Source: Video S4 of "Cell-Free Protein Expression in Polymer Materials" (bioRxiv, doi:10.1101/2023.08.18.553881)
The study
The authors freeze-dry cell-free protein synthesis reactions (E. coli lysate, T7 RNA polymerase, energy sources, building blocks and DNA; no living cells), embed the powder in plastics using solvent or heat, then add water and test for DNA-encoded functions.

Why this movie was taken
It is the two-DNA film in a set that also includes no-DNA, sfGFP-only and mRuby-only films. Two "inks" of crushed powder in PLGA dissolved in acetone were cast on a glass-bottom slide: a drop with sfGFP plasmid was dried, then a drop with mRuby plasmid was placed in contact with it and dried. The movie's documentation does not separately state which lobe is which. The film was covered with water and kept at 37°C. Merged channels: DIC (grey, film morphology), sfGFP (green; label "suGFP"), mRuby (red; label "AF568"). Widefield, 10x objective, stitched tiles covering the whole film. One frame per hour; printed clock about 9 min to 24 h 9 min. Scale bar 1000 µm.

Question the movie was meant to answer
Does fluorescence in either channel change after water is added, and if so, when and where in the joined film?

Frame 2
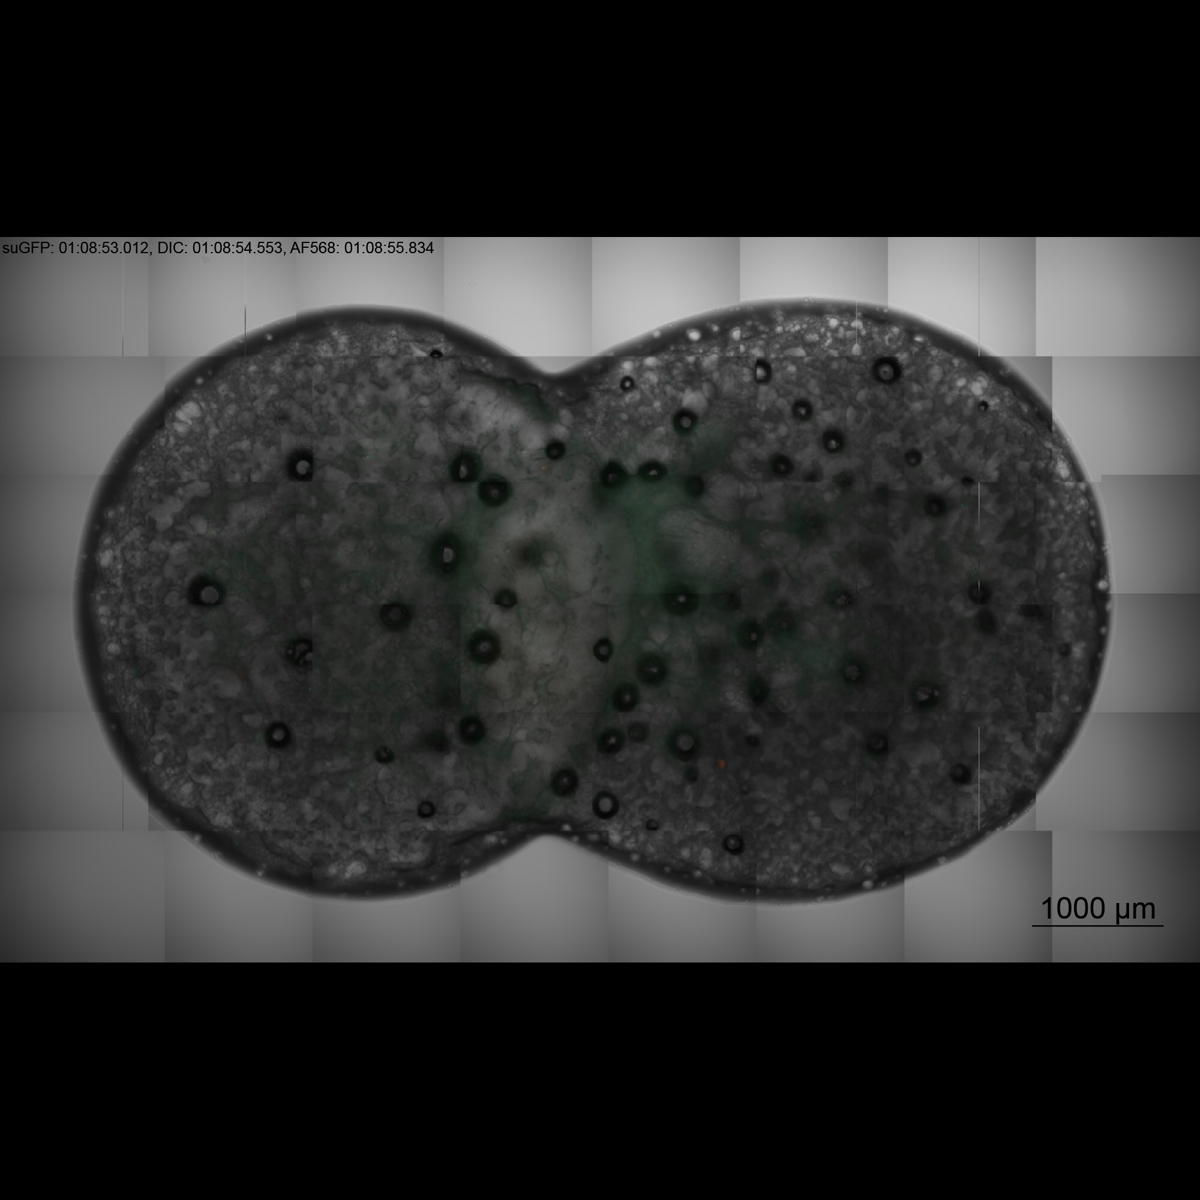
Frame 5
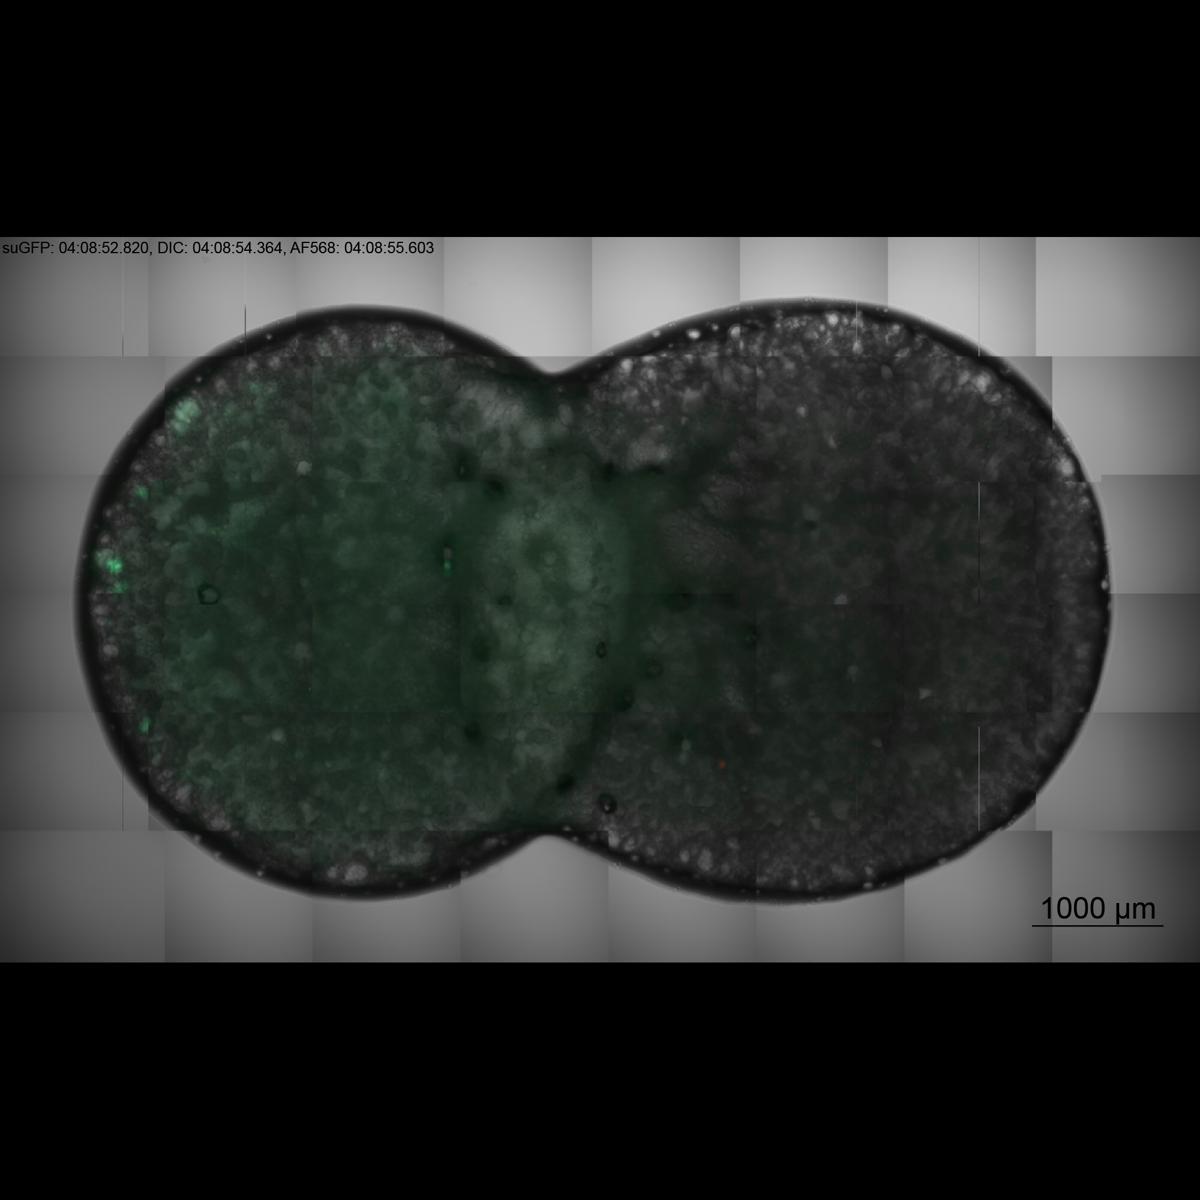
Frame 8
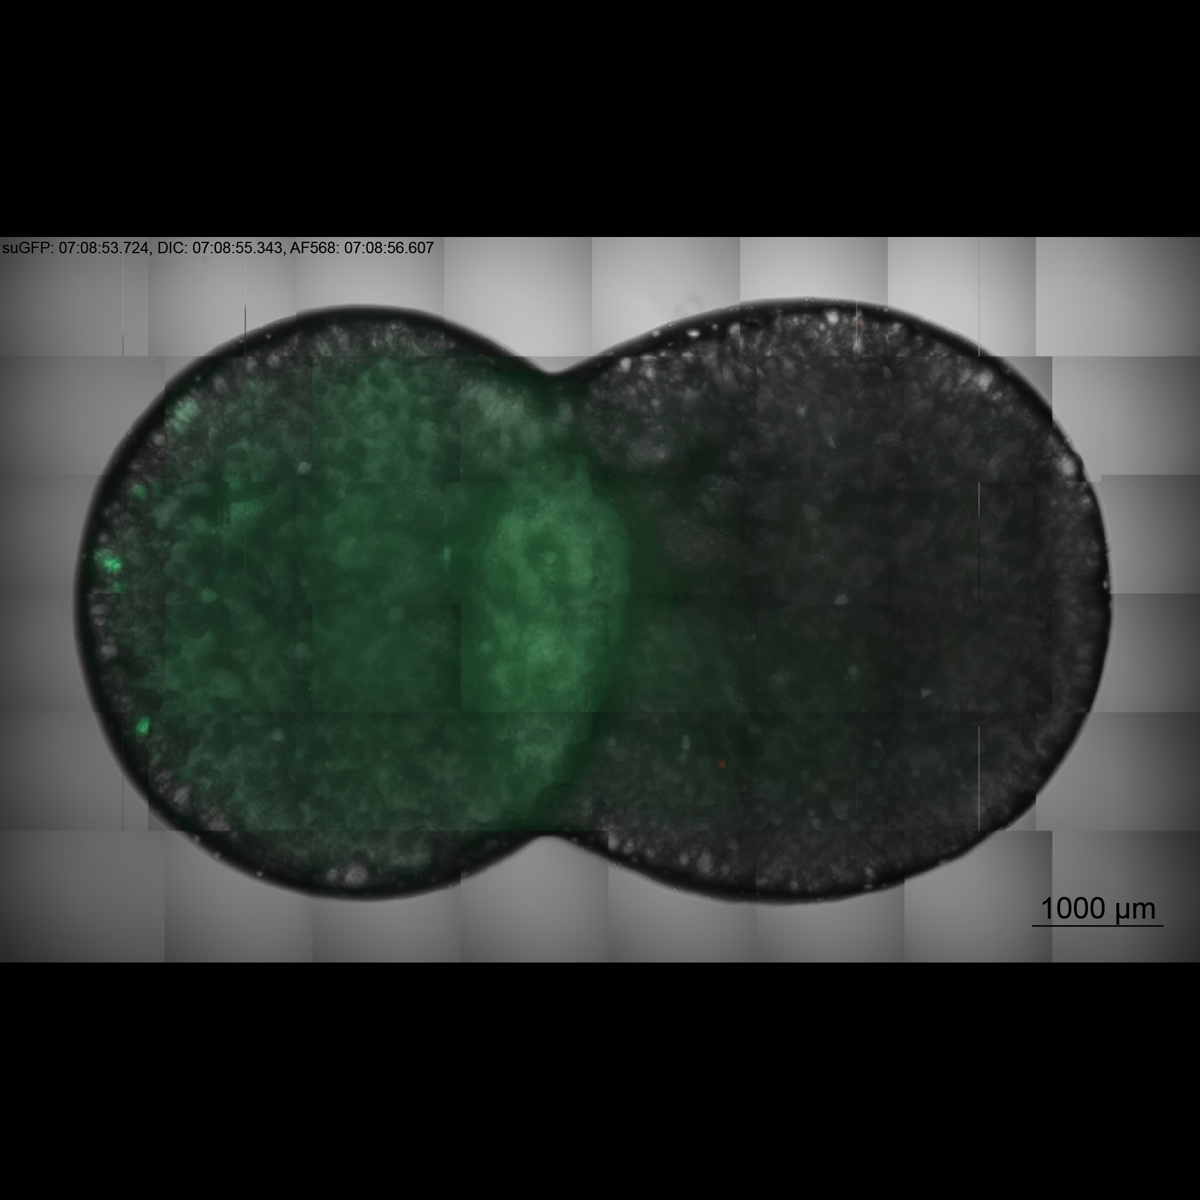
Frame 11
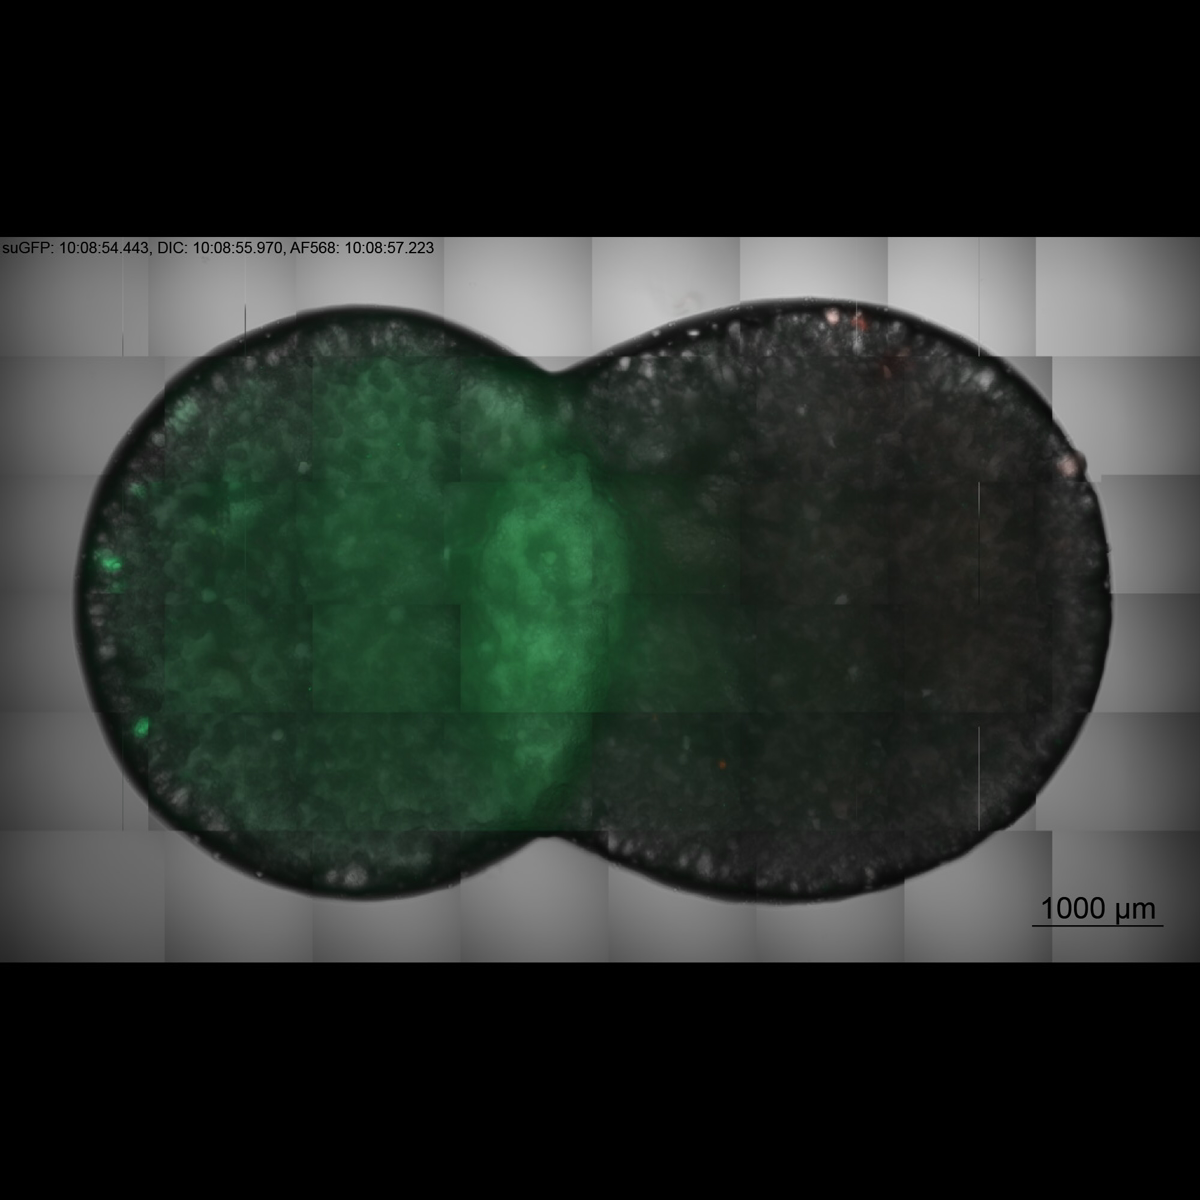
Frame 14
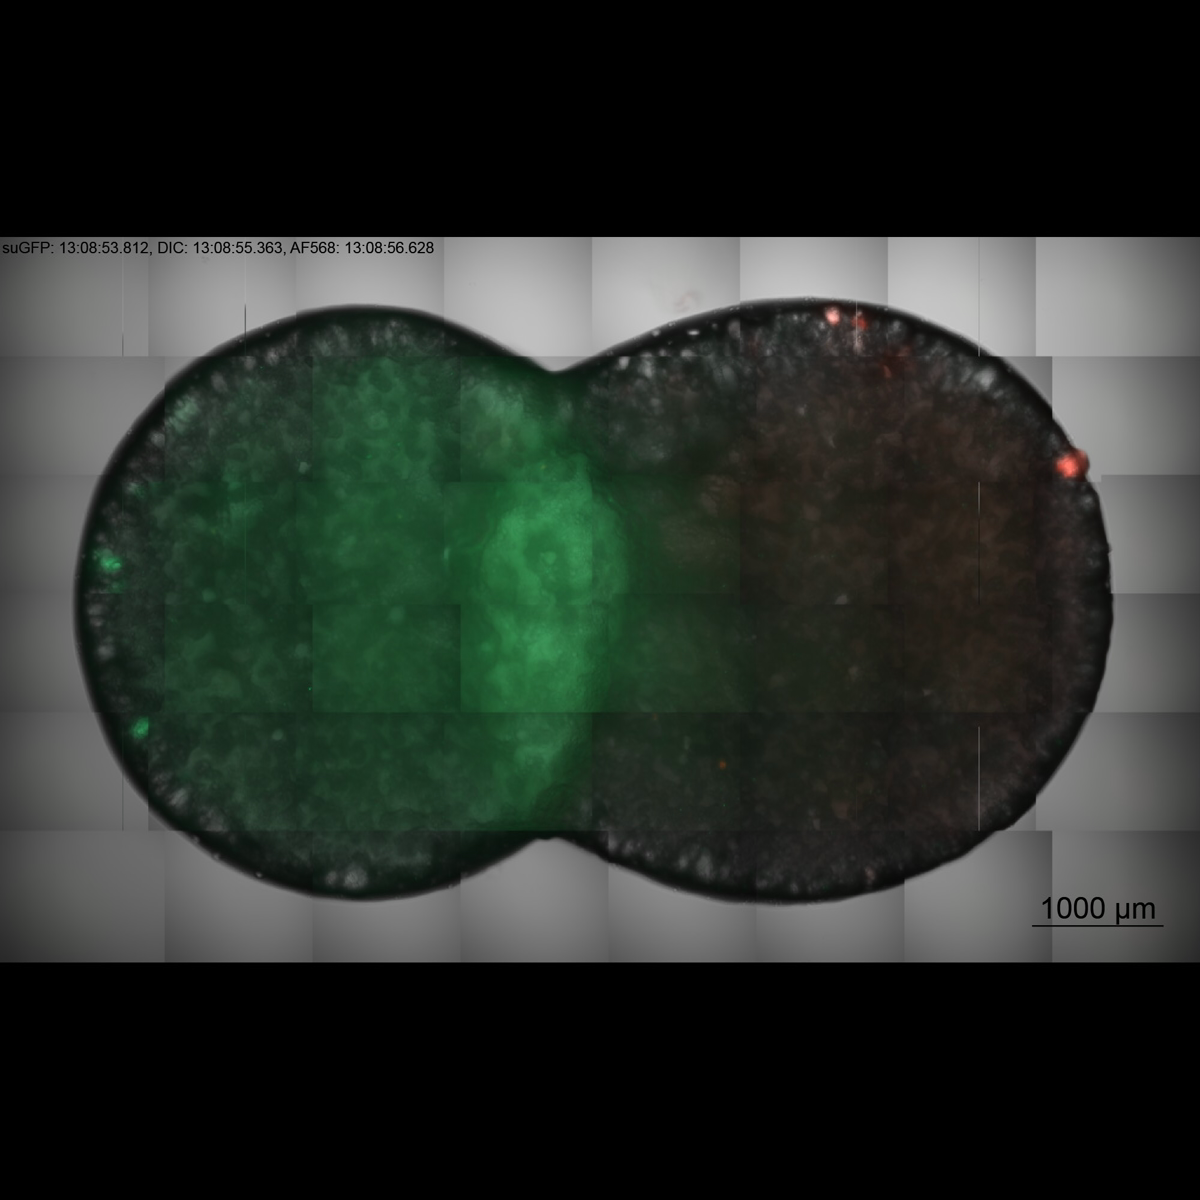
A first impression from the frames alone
A pale, wrinkled structure visible at 1 h marks the site of the later mRuby hot spot beside the seam. Frames: by 1-3 h a pale, folded oval is visible in DIC just beyond the waist. From about 12-13 h a patch at the same place gains mRuby, and by 24 h it is the brightest broad area of the lobe. It has a rather sharp seam-side edge and keeps nearly its full rate while the rest slows. The notes mention the patch but do not link it to this early structure. Inference: wetting may have made a water-filled blister, a delaminated skin or a powder-rich fold where the second drop's acetone met the first film. Such a microreactor could have more water, oxygen or lysate than the surrounding pores, so polymer mechanics in the first hour would set where protein appears half a day later. A clearer optical window over uniform mRuby is the main alternative.

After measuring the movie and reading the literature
Early pale patches foreshadow where protein glows
In three of three plastic films that make a fluorescent protein when wetted, pale blotches seen in transmitted light two hours after adding water tend to mark the spots that glow more brightly many hours later, including the brightest red patch of the two-colour film, but it is untested whether these blotches hold more protein or only show it better.

The decisive test, an inert dye or a thickness map to separate protein amount from visibility, cannot be run on these merged widefield movies. What follows is therefore a spatial coincidence with an untested cause.

These films hold dried bacterial extract and DNA in the plastic PLGA; water starts protein synthesis. The first reader noticed that the brightest broad patch of red protein at 24 h sits where a pale, textured oval was visible at 1 h.

The coincidence is real, in one film. The oval is absent in the dry film and clear at 1 h. The peak of later red gain falls inside it: 117 units against a lobe median of 56. Within one tile, oval and patch overlap with Dice 0.77. The patch neither drifts nor saturates and is in the authors' unmerged red image.

It extends beyond the seam. Pale lobed domains appear after wetting in all four films. In 3 of 3 DNA films, transmitted-light brightness at 2 h predicts later reporter locally: r up to 0.46 in this lobe, 0.48-0.56 with mRuby alone and 0.43-0.57 with sfGFP alone, nulls near zero. In this lobe 35 of 41 pale domains have excess red. The link is partial: domains at least as pale have a third of the patch's excess.

Two details fail. The patch's final rate is 72% of peak, within the 65-90% of its surroundings, and it starts later than most of the lobe. Its seam-side edge is about 0.4 mm wide.

Why pale domains are brighter is open. I favour, at about 40%, pockets rich in water and extract where protein gathers. A clear optical window is nearly as likely (35%), and locally thicker ink is possible. Against the window, raw green background in the DNA-free film is lower in pale domains, and the patch-to-neighbour red ratio rises from 0.80 to 1.23 at a steady transmitted-light ratio, partly exaggerated by cross-talk. For it, mean reporter contrast (13%) does not exceed transmitted-light contrast (15-18%), the DNA-free film's red background may share it, and its green gain correlates at 0.37-0.52. The DNA-free film is thus no clean negative.

The paper pictures the patch (Figs 3C, S6) but, in passages read, discusses only left-right localisation, opacity, diffusion and variable loading. Pores in wet PLGA governing cargo and structure confining cell-free expression are known. An early map partly predicting the later one in PLGA was not found in print: a modest extension.

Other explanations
1. Optical window (pale areas scatter less, so equal mRuby looks brighter), about 35%. For: mean mRuby contrast is no more than DIC contrast, and S1 red background may share it. Against: raw green background is anti-correlated with pale areas, though it may come from the polymer or another depth; patch/neighbour ratio changes at constant DIC ratio.
2. More ink or powder under the patch (loading or thickness, second drop pooling against the first film), about 18%. For: the paper admits variable powder loading; replicate stills show red at the right of the seam; similarly pale domains elsewhere are not hot. Against: no oval in the dry frame.
3. Water or oxygen supply boosting synthesis in the patch, about 5%. Against: late onset and ordinary slowing.
4. Tile shading, merge or saturation artefact, under 2%. The patch is in the unmerged mRuby image of Fig S6, unsaturated, and its seam-side boundary lies inside a tile. Tile shading does affect comparison with neighbouring tiles.
5. Dry bubbles becoming pockets: rejected; 33 bubble sites, mean local red excess -0.06 +/- 0.97.

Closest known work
Nearest opened: PMC11334185 (passages only), cell-free expression in bioprinted agarose. Same: material structure sets where protein appears; gel pores are proposed to concentrate components. Differs: designed channels in hydrogel, not spontaneous domains in dried PLGA. PMC10819773 (passages only), review of PLGA implants. Same: pores form on water absorption and erosion, hydrophilic molecules localise near macropores, morphology governs release. Differs: drug release, no synthesis. Source preprint 10.1101/2023.08.18.553881 (relevant sections): patch pictured, link not made. Not opened: PMC7909807 (protein loading depends on PLGA pores), PMC10356837 (water-assisted blisters in MoS2 films). LEFT AS NEW: only that the 2 h transmitted-light map partly predicts the later reporter map in cell-free PLGA films, in 3 of 3 DNA films. Nine searches did not find it; the tool matches titles and abstracts only.

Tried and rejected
Sustained-rate claim: not special to the patch. Bubbles as seeds: no local red excess. Domain size as predictor of excess: Spearman 0.24, p=0.13, n=41. S1 autofluorescence gain (r 0.37-0.52) counts against pockets of reporter; I give it less weight because it is referenced to the 1 h frame, when dark walls were greener, and raw unmixed maps show no positive relation. A first unmixing run returned no output and was repeated in smaller parts. Unmixing uses display colours estimated from a compressed merge; small mRuby estimates are unreliable (negative in S2 under bright green). Not run: inert dye, confocal or OCT, raw channels (not available); early-oval test in replicate two-drop films (stills too small).

